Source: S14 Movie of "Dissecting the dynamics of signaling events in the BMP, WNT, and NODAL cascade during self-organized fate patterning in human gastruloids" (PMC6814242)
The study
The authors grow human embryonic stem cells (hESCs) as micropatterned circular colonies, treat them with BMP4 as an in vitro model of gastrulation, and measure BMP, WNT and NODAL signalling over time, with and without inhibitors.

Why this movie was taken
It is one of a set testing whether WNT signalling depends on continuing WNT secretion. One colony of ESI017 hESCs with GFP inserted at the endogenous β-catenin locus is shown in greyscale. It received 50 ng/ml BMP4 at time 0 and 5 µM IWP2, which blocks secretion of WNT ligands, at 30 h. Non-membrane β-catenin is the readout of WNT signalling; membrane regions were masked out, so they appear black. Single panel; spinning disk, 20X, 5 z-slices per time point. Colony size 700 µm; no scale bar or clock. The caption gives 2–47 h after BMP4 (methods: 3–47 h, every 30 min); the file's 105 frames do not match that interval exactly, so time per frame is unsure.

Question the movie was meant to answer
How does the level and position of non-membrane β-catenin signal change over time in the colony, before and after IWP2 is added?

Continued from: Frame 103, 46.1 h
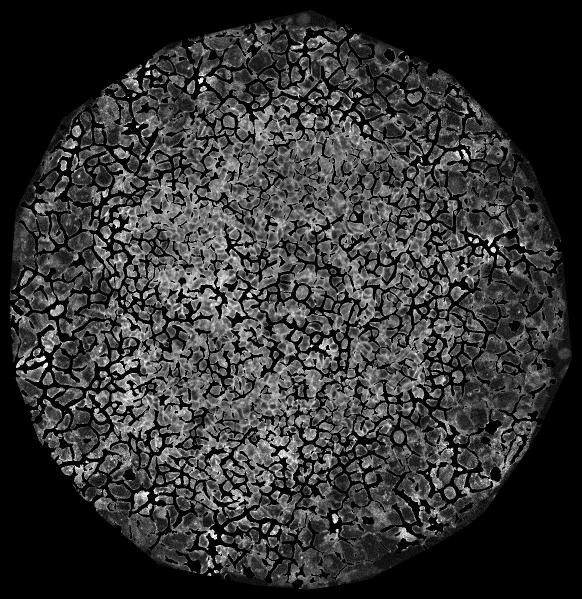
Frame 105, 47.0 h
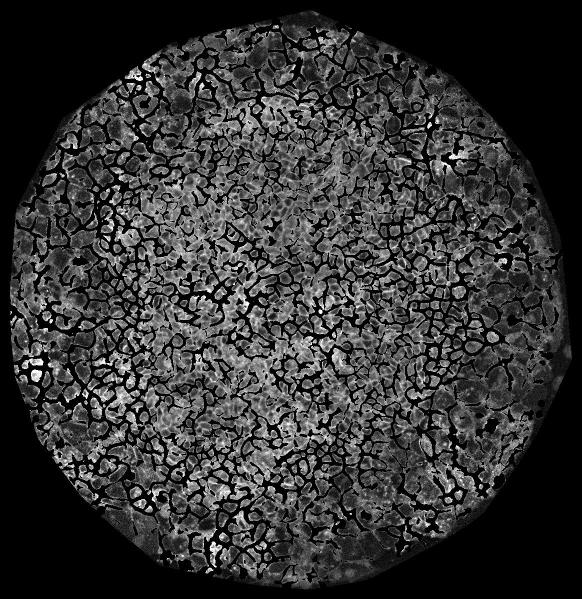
The colony ends the movie with its WNT-like domain filling the interior, about seventeen hours into IWP2. Cells at and around the centre now hold as much non-membrane β-catenin as any in the colony, slightly more than the old outer band, and all of the interior exceeds most of the broad rim cells. The brighter cells left of centre even out by 47.0 h.

Across the whole movie, β-catenin rose in a band inside the margin before the block, and its inner edge then swept to the centre at roughly 13 µm per hour instead of collapsing. Sister colonies put this in context. One without IWP2 shows the same inward sweep at a similar speed, and one given IWP2 from 15 h also forms a band that spreads inward. The block at 30 h therefore did not visibly stop or slow the front. The outer band does end dimmer here than in the untreated colony, which may mean some weakening, but with one colony of each and no shared intensity scale this is uncertain. Crowding and adhesive β-catenin remain confounders.

Local turnover continues. The knot on the right rim breaks up while another bright focus appears above it, and on the left rim a compact bright cell at 46.6 h becomes adjoining bright pieces, possibly division or fragmentation.

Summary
A confined hESC epithelium holds β-catenin at cadherin junctions and in a free pool that the destruction complex degrades unless WNT stabilises it. In other work on these colonies BMP4 acts through a BMP–WNT–NODAL cascade (PMC9106331), and the slow start here fits such a relay. At 2 h the colony is low and unpatterned. Through about 21 h no signalling domain is clear, but the epithelium remodels: a stretch of margin retracts until about 12 h and refills by 19 h, and junctions join into near-complete outlines. From about 23 h cells in a broken band inside the margin hold more non-membrane β-catenin, and by 28.8 h these patches join into an arc. After IWP2 at 30 h the band does not decay. Its inner edge sweeps steadily toward the centre at roughly 13 µm per hour: about 160 µm inside the margin at 30.6 h, 200 µm at 35.3 h, 275 µm at 40.1 h, and the centre itself at about 45 h. The outermost part of the band fades slightly after 37.5 h. By 47 h the domain is a broad, fairly even disc, bordered by a rim of broad, dim cells. Brief colony-wide brightenings at 20.2 and 32.7 h coincide with breaks in the sister colonies, so they are probably shared handling or refocusing rather than biology.

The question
Non-membrane β-catenin is low and unpatterned at first, rises in an incomplete band inside the edge from about 23–30 h, persists after IWP2, and spreads inward as a front until it fills the interior. Compare 21.0 h (no domain), 30.6 h (arc), 35.3 h (band with dimmer centre), 41.4 h (small dim centre) and 47.0 h (disc). The movie answers clearly that the signal outlasts the block, and that cells which were dim at 30 h still turn it on. The sister colony without IWP2 shows the same sweep at a similar speed, and one given IWP2 at 15 h also forms an inward-spreading band. A colony given the BMP-receptor inhibitor LDN from 0 h, in a separate experiment, forms no such band, so the pattern needs BMP signalling. The front thus does not visibly need continuing WNT secretion after 30 h. Remaining limits are one colony per condition, a dimmer outer band than in the untreated colony, uncertain time per frame, possible residual ligand or incomplete inhibition, and unmasked adhesive β-catenin. In other work the same IWP2 dose abolishes BRA when present throughout and still reduces streak markers when added at 24 h (PMC9106331), so a lasting β-catenin signal need not mean unchanged fate.

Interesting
1. The domain moves as a front at near-constant speed and ends as a plateau rather than a standing ring. Labelled cells in another colony of this study drift inward far more slowly, so signalling probably passes from cell to cell instead of being carried. The movement is well supported, its carrier unknown. NODAL, or another relay not needing new WNT, is a guess. Test by blocking WNT secretion and NODAL receptors together at 30 h, and by blocking WNT response downstream of the ligand.

2. The domain's outer boundary follows a change in cell shape: by 35–41 h broad, dim cells at the rim abut small, crowded bright cells. Edge differentiation could lower β-catenin, or its apparent level could follow cell height and density. The association is clear, its cause uncertain. Test with 3D segmentation, nuclear β-catenin normalised to a nuclear marker, and fate staining.

3. Junctions repeatedly converge into star-shaped knots with bright signal, which mostly dissolve within a few time points, from about 19 h onward. They may mark extrusion, apical constriction or cell death. Their transience is fairly certain, their identity is not. Test with nuclear, myosin and caspase reporters at shorter intervals.

